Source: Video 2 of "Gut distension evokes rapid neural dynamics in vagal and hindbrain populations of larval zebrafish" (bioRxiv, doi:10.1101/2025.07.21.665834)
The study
The authors deliver small volumes of liquid into the gut of awake, agarose-embedded zebrafish larvae through a fine bent glass needle (microgavage) while imaging calcium in vagal and hindbrain neurons with a two-photon microscope.

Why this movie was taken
It documents the needle-insertion procedure. It is an infrared camera recording of a side gavage under the two-photon microscope. Grey levels show infrared light, not calcium. The method uses a direct camera view and a prism view; whether both appear throughout is unsure. Larvae for these experiments were 6-10 dpf Tg(elavl3:H2B-GCaMP8m); the age and line of this fish are not stated. The movie opens with a title card. Labels and dashed outlines mark the gavage needle and gut in the last frame, with a 1 mm bar and a printed clock (apparently h:min:s:frame). The procedure lasts about 5 min. Playback speed is unsure: 20X on the title card, 5X in the caption.

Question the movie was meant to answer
How does the needle move relative to the mouth and gut during insertion, and does the fish or its tissue visibly react?

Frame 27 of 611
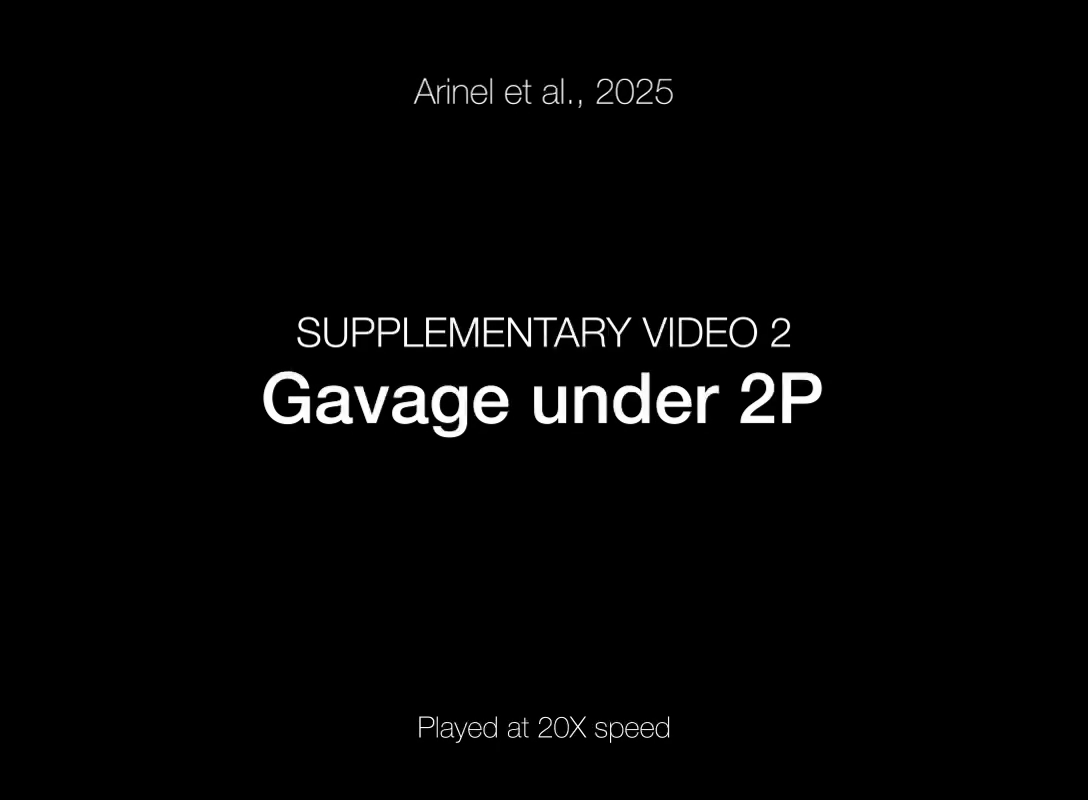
The system is the gut and its nerve supply in an awake zebrafish larva, held in agarose. Food normally passes from the mouth through the pharynx and a short, muscular oesophagus into the intestinal bulb, the wide front part of a gut that has no true stomach. From other work, enteroendocrine cells in the gut lining sense nutrients and irritants, and vagal sensory neurons, whose cell bodies lie in ganglia behind the ear, carry chemical and stretch signals to the hindbrain. Microgavage puts liquid directly into the gut, so the stimulus largely skips taste and active swallowing.

The needle must still pass through the mouth, pharynx and oesophagus, which have their own touch-sensitive innervation. Insertion could therefore trigger gulping, gagging-like contractions or a struggle, and could stretch or displace tissue. That makes this procedure a test of how much the needle alone disturbs the animal. The infrared view can reveal movement and deformation but not neural activity, and at the stated 20X playback a tail flick lasting a fraction of a second could fall between frames.

The larva's state cannot be judged yet: only the title card is showing, so there is no baseline for posture, heartbeat or gut movement.

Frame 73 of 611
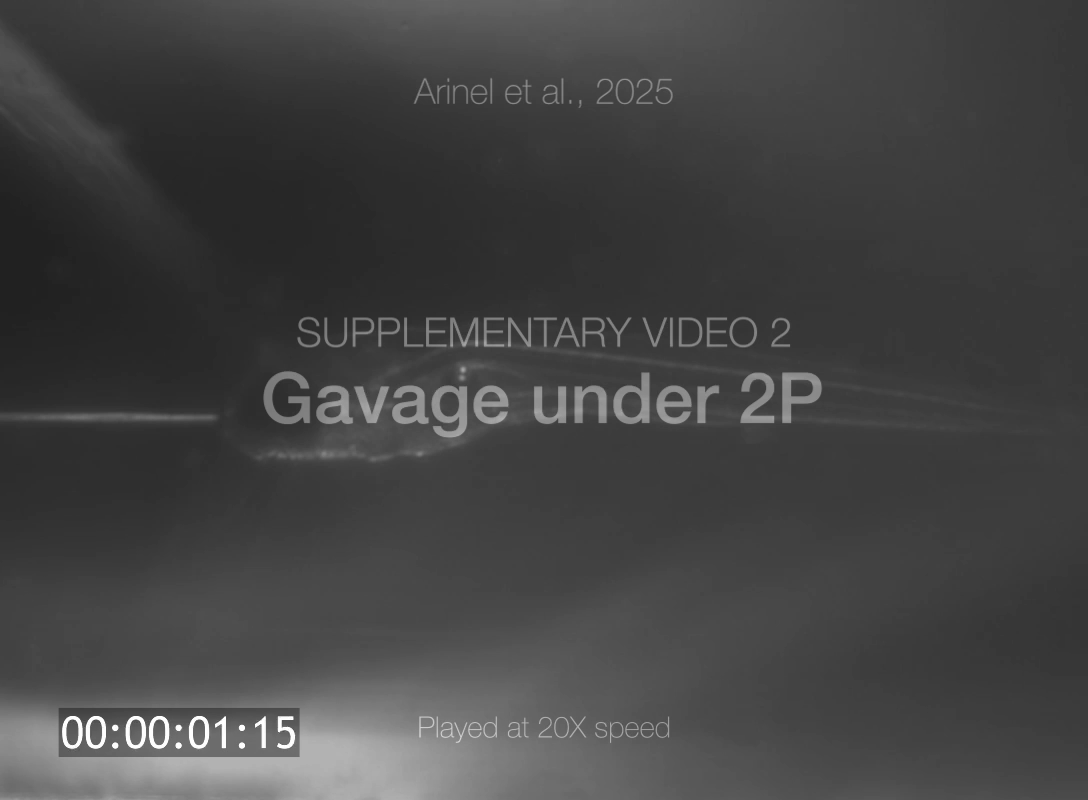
The larva appears at rest in its mount, with the needle probably poised just outside the mouth, so this is the first view of the animal as insertion begins. Its blunt head faces a thin, straight line that stops just short of the snout and is probably the needle, although an edge in the agarose could look similar. The trunk tapers away behind the head in a straight line, with no bend suggesting a tail flick or struggle at this instant.

The rounded front of the body holds the pharynx and, further back, the intestinal bulb. The paired bright points within it may be reflections from the gas-filled swim bladder, which lies above the gut, but the fading title hides much of this region. If the line is the needle, the oral and pharyngeal lining has probably not yet been touched. One still view, about 1 s into the clock, gives a reference posture but cannot show heartbeat, gut motility or a reaction.

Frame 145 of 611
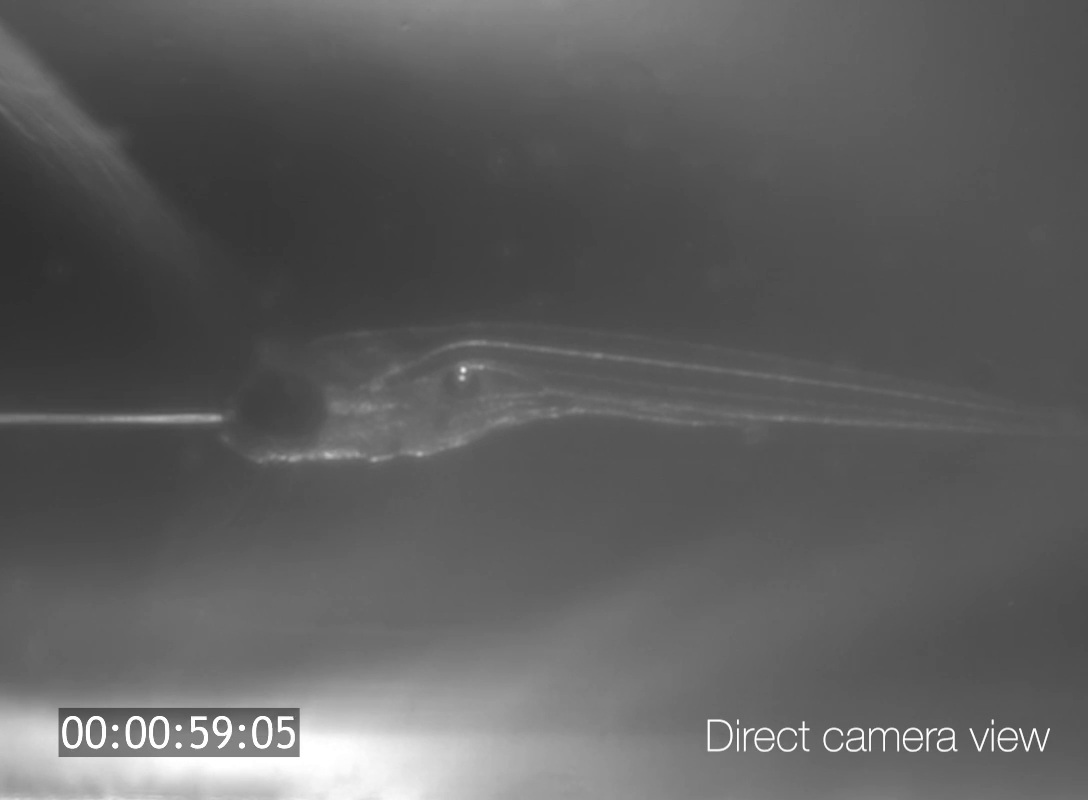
The needle is probably already entering the larva's mouth during this first minute. Fine marks along the shaft keep their spacing and slide toward the head by about 0.8 of an eye's width, roughly a quarter of a millimetre, yet the bright end stays fixed at the snout. A free tip would have moved with the marks, so the fixed end is probably where glass passes out of sight between the lips, and the tip is hidden behind the dark, pigmented eye. The feed is uneven: it nearly stops from about 0:13 to 0:25, then runs fastest from about 0:40. Oral and pharyngeal touch endings could therefore already be engaged.

The front of the lower jaw's outline drops by roughly 0.01 mm between about 0:30 and 0:48, while its rear part stays level. This suggests a slightly wider gape, either prised by the glass or made by the fish, though changing reflections could contribute.

The swim bladder, belly outline and trunk hold still, with no struggle or tailward push. Agarose restrains movement, and heartbeat, very brief twitches and vagal activity would not show here.

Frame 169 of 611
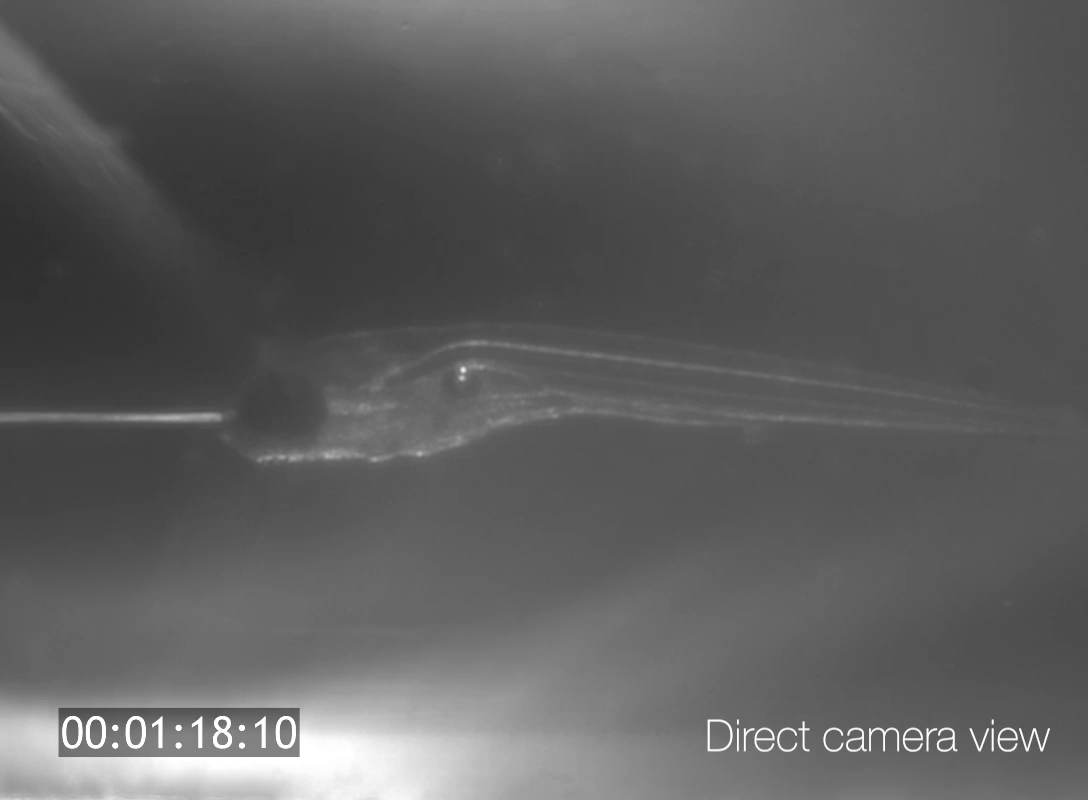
The needle goes slightly deeper and then rests, while the larva stays still. Marks on the shaft slide headward by another sixth of an eye's width, about 0.05 mm, until roughly 1:09, and then hold position for the last 9 s. The shaft still vanishes at the snout, so its tip is probably hidden in the mouth cavity or front pharynx behind the eye.

From other work, touch to a larva's head activates trigeminal neurons that contact the Mauthner escape cell, and the touch-evoked C-start habituates rapidly (PMC6449028). No escape or lasting struggle appears here, even though the glass is probably touching the lips and mouth lining. Slow, steady contact may be too gentle to trigger the reflex, the reflex may have habituated, or agarose may be suppressing the movement. A brief twitch could also fall between frames.

The eye, swim bladder, belly outline and trunk keep their places, so nothing suggests that the gut is being pushed back. The lower jaw stays at its slightly lowered position, consistent with a mouth held a little open around the shaft.

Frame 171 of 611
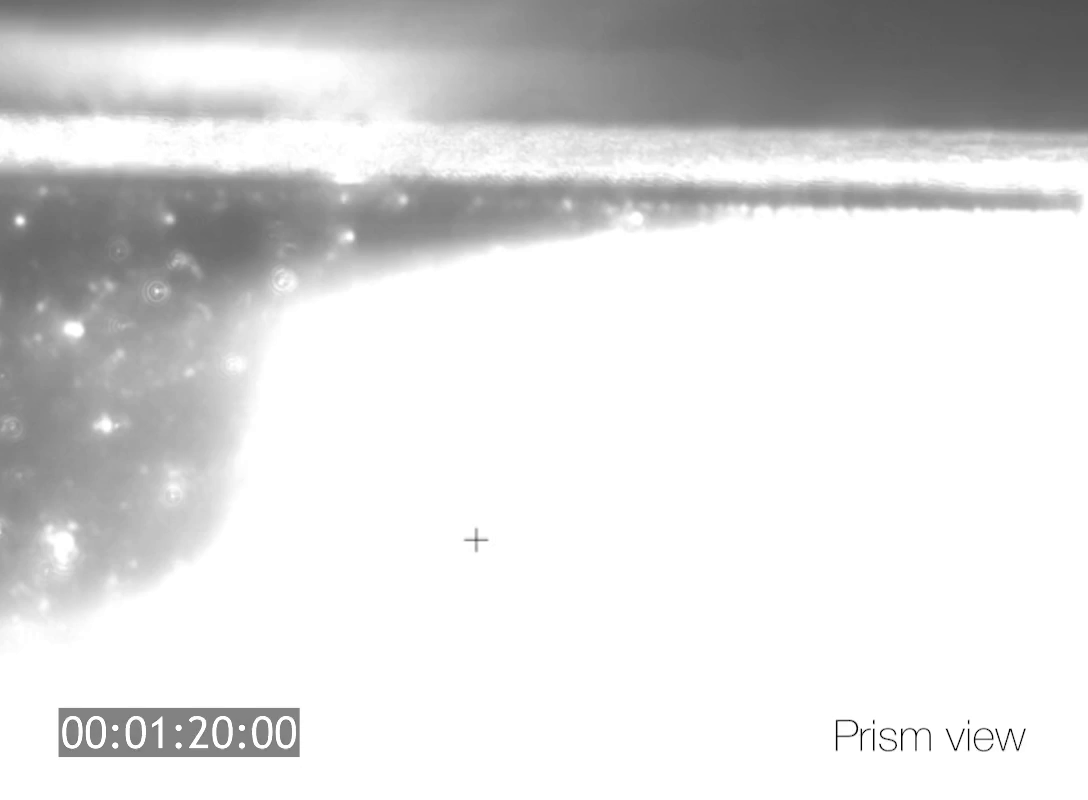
Nothing can be read about the larva's response here, because the recording has switched to the prism view less than 2 s after the last note and no eye, mouth, swim bladder or gut can be recognised. The abrupt change is the viewpoint, not a movement of the fish or its tissue. Much of the scene is saturated, so even a real twitch could be lost. The long, straight band could be part of the needle, but it could equally be an edge of the mount, and it should not be taken as a needle inside the animal.

A second angle matters biologically because the side view shows height but not left-right position. The mouth opens on the midline and leads to a narrow oesophagus, so an off-centre needle would probably press on the jaw or pharyngeal wall. The side view suggested that glass is already between the lips; whether it is centred remains unknown.

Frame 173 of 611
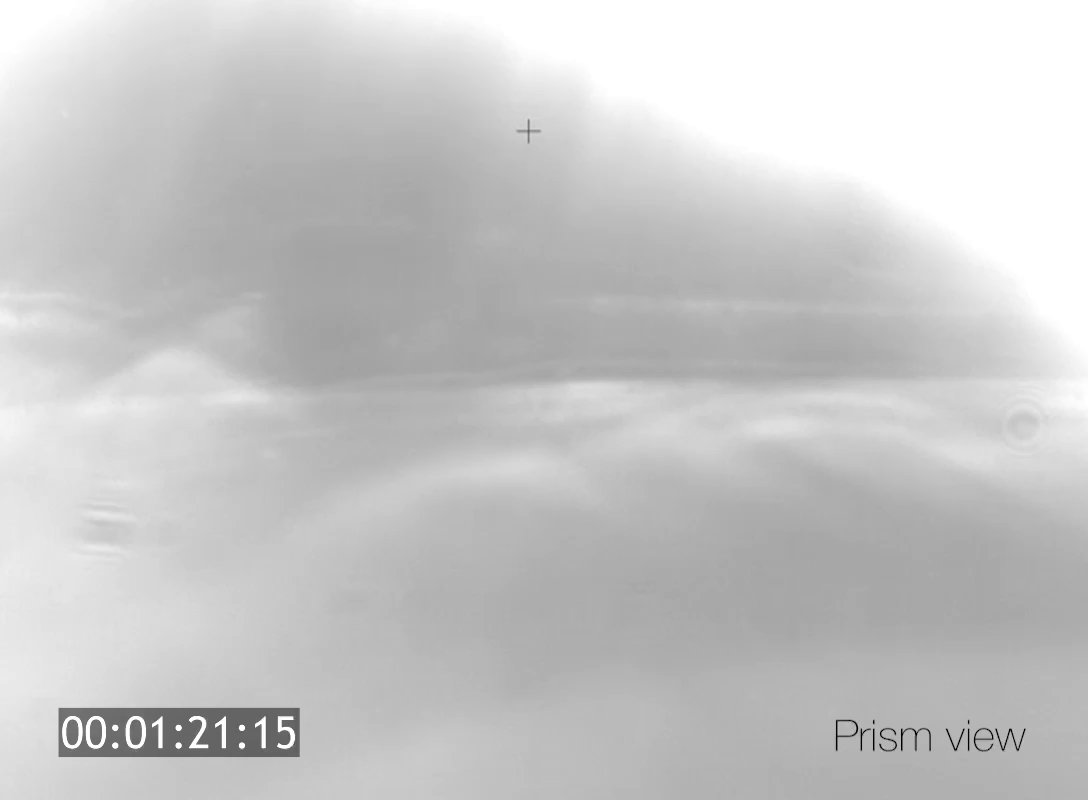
The larva's behaviour and gut position still cannot be read, because the whole prism scene is replaced within about a second and a half. Everything changes at once between neighbouring frames, as expected from a cut or a move of the camera or stage rather than from a larva held in agarose. A tail flick or gulp would bend the trunk or move the jaw, leaving the surroundings in place.

The fish is probably in view but out of focus. A dark patch, a pale wedge and a faint line running away from them could be the head and trunk seen from another side, although cut agarose or the prism edge could make similar shapes. The long band seen before is gone, which does not mean that a needle was withdrawn. Whether the needle is centred in the mouth remains unresolved.

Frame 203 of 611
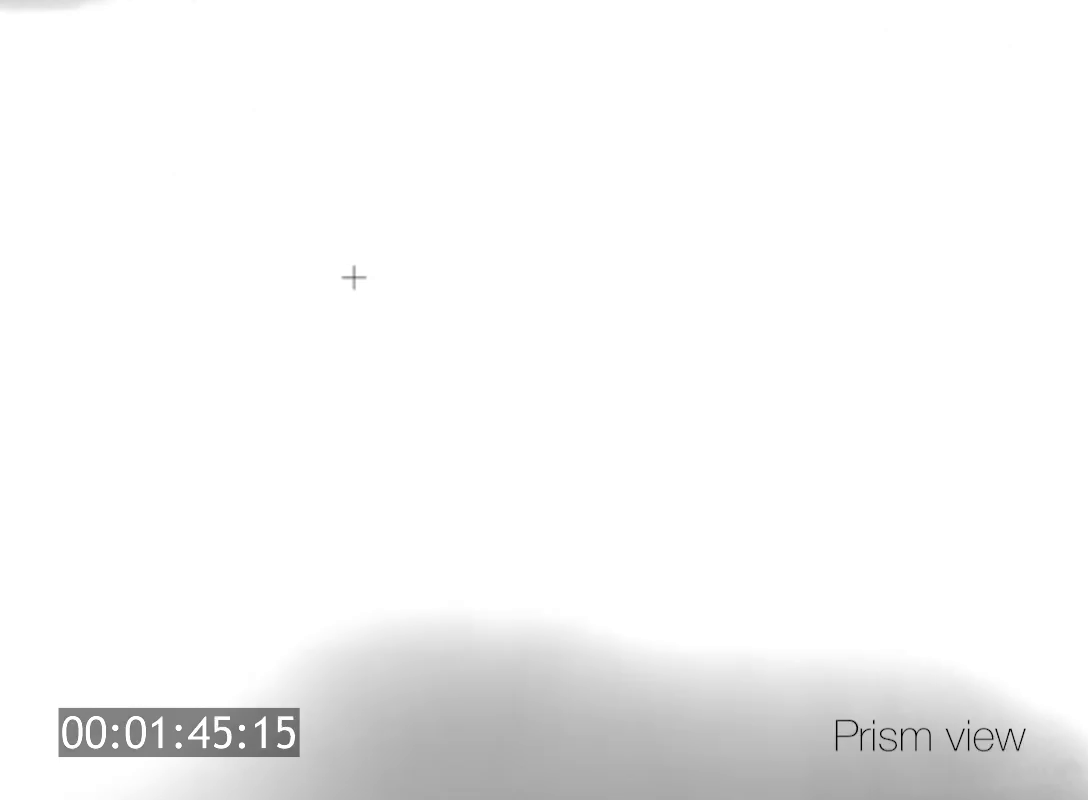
The larva lies still while the operator focuses through the prism, and the needle appears to run along its midline. Two dark rounded patches sharpen side by side, each about as wide as the eye in the direct view, so they are probably the two eyes, seen from above or below. Behind them a fine beaded line marks the midline of the trunk, perhaps pigment or segmented muscle. Ahead of them a bright, interrupted straight line runs in line with that midline and reaches the gap between the eyes. It is probably the needle, aimed at or already in the mouth, though an agarose edge could contribute. The pale wedge and curved outline beside it are more likely cut agarose in front of the snout.

A centred approach matters because the mouth and oesophagus lie on the midline, so the glass should press less on one side of the pharynx.

These structures shift together without bending or changing spacing, as expected from a stage or camera move rather than a struggle. They then hold still for a few seconds, with no visible gulp or trunk flexion. By 1:45 they have left view. How far the tip lies inside the mouth cannot be read from this angle.

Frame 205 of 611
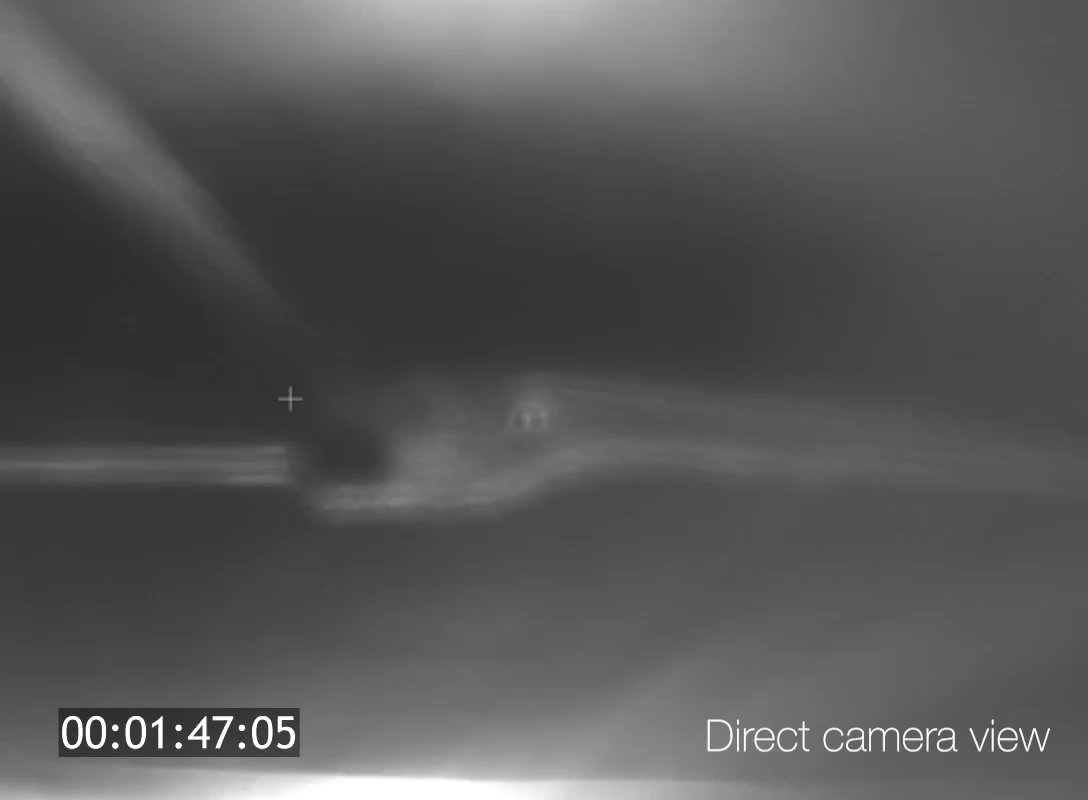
The larva has come through the prism interlude in the same quiet, straight posture. Back in the direct view at 1:47, the dark eye, the swim bladder with its paired bright points, the belly outline and the trunk are arranged much as before. There is no trunk bend and no visible push of the belly tailward, so a lasting struggle or gut displacement is unlikely. A brief gulp or flick during the prism view could still have been missed.

The needle still disappears at the snout, level with the eye, and no shaft shows behind the eye. The tip is therefore probably still hidden within the mouth or front pharynx, where it rested before the switch. The band is about half as tall as the eye, but the whole view is out of focus, so its true width and any fit to the narrow oesophagus cannot be judged. A second, oblique blurred band reaches toward the head; it is probably a cut agarose edge.

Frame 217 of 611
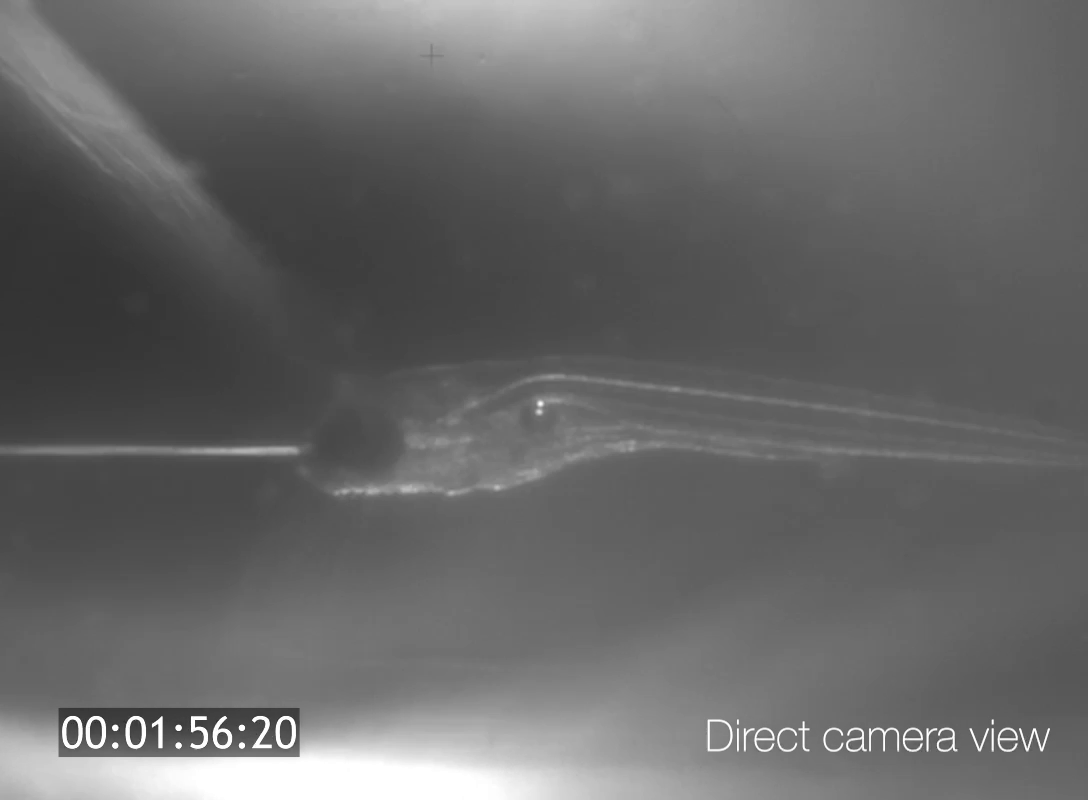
The larva remains quiet while the view is refocused, and the needle rests where it was left, with its tip probably hidden inside the mouth. Fish and needle shift together across the field and then sharpen together at about 1:53. That points to a stage and focus adjustment rather than a struggle. Once sharp, the marks on the shaft sit within a few micrometres of where they were before the prism view, so the needle was neither fed nor withdrawn meanwhile. A dim stub continues past the bright end into the snout, as expected of glass seen through the lips.

Focus also shows that the broad band was mostly blur: the needle is a fine shaft, roughly a tenth as tall as the eye, narrow enough to pass along the oesophagus.

The long bright line arching above the swim bladder is probably the notochord's edge or reflective pigment. The belly outline below shows no dent or tailward push, so the gut appears undisturbed.

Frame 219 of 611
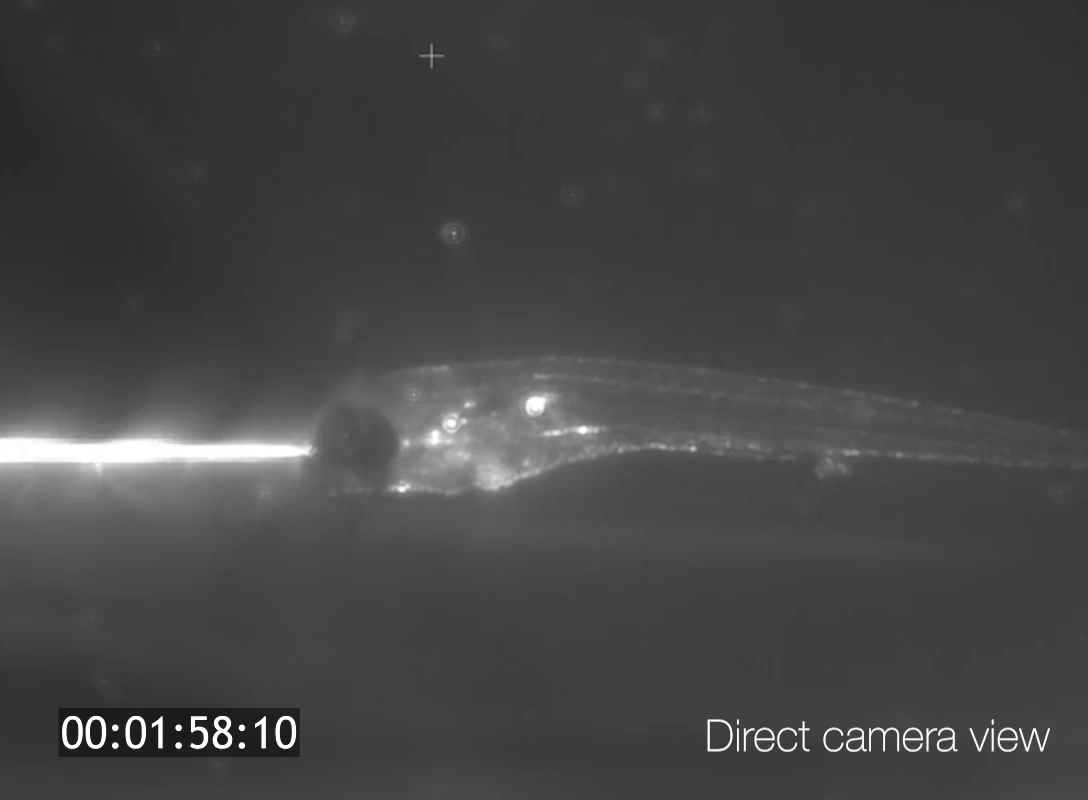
The larva shows no visible reaction, and the needle has probably not moved. Within about a second and a half the lighting changes sharply, so the altered brightness of the tissue is not a physiological response. The eye, swim bladder, belly outline and trunk keep their places, with no flexion or tailward push on the gut.

The bright end of the needle now reaches closer to the eye, by roughly a tenth of an eye's width. The new light has probably lit up the short length of shaft inside the snout that was only a dim stub before. No shaft emerges behind the eye, so the pharynx beyond it has probably not yet been crossed.

The new lighting picks out reflective spots between eye and swim bladder, possibly otoliths of the inner ear or pigment, and a bright streak below the swim bladder that could mark the upper gut wall. The oblique band has vanished while the needle remains, so it was more likely an agarose edge or reflection than part of the needle.

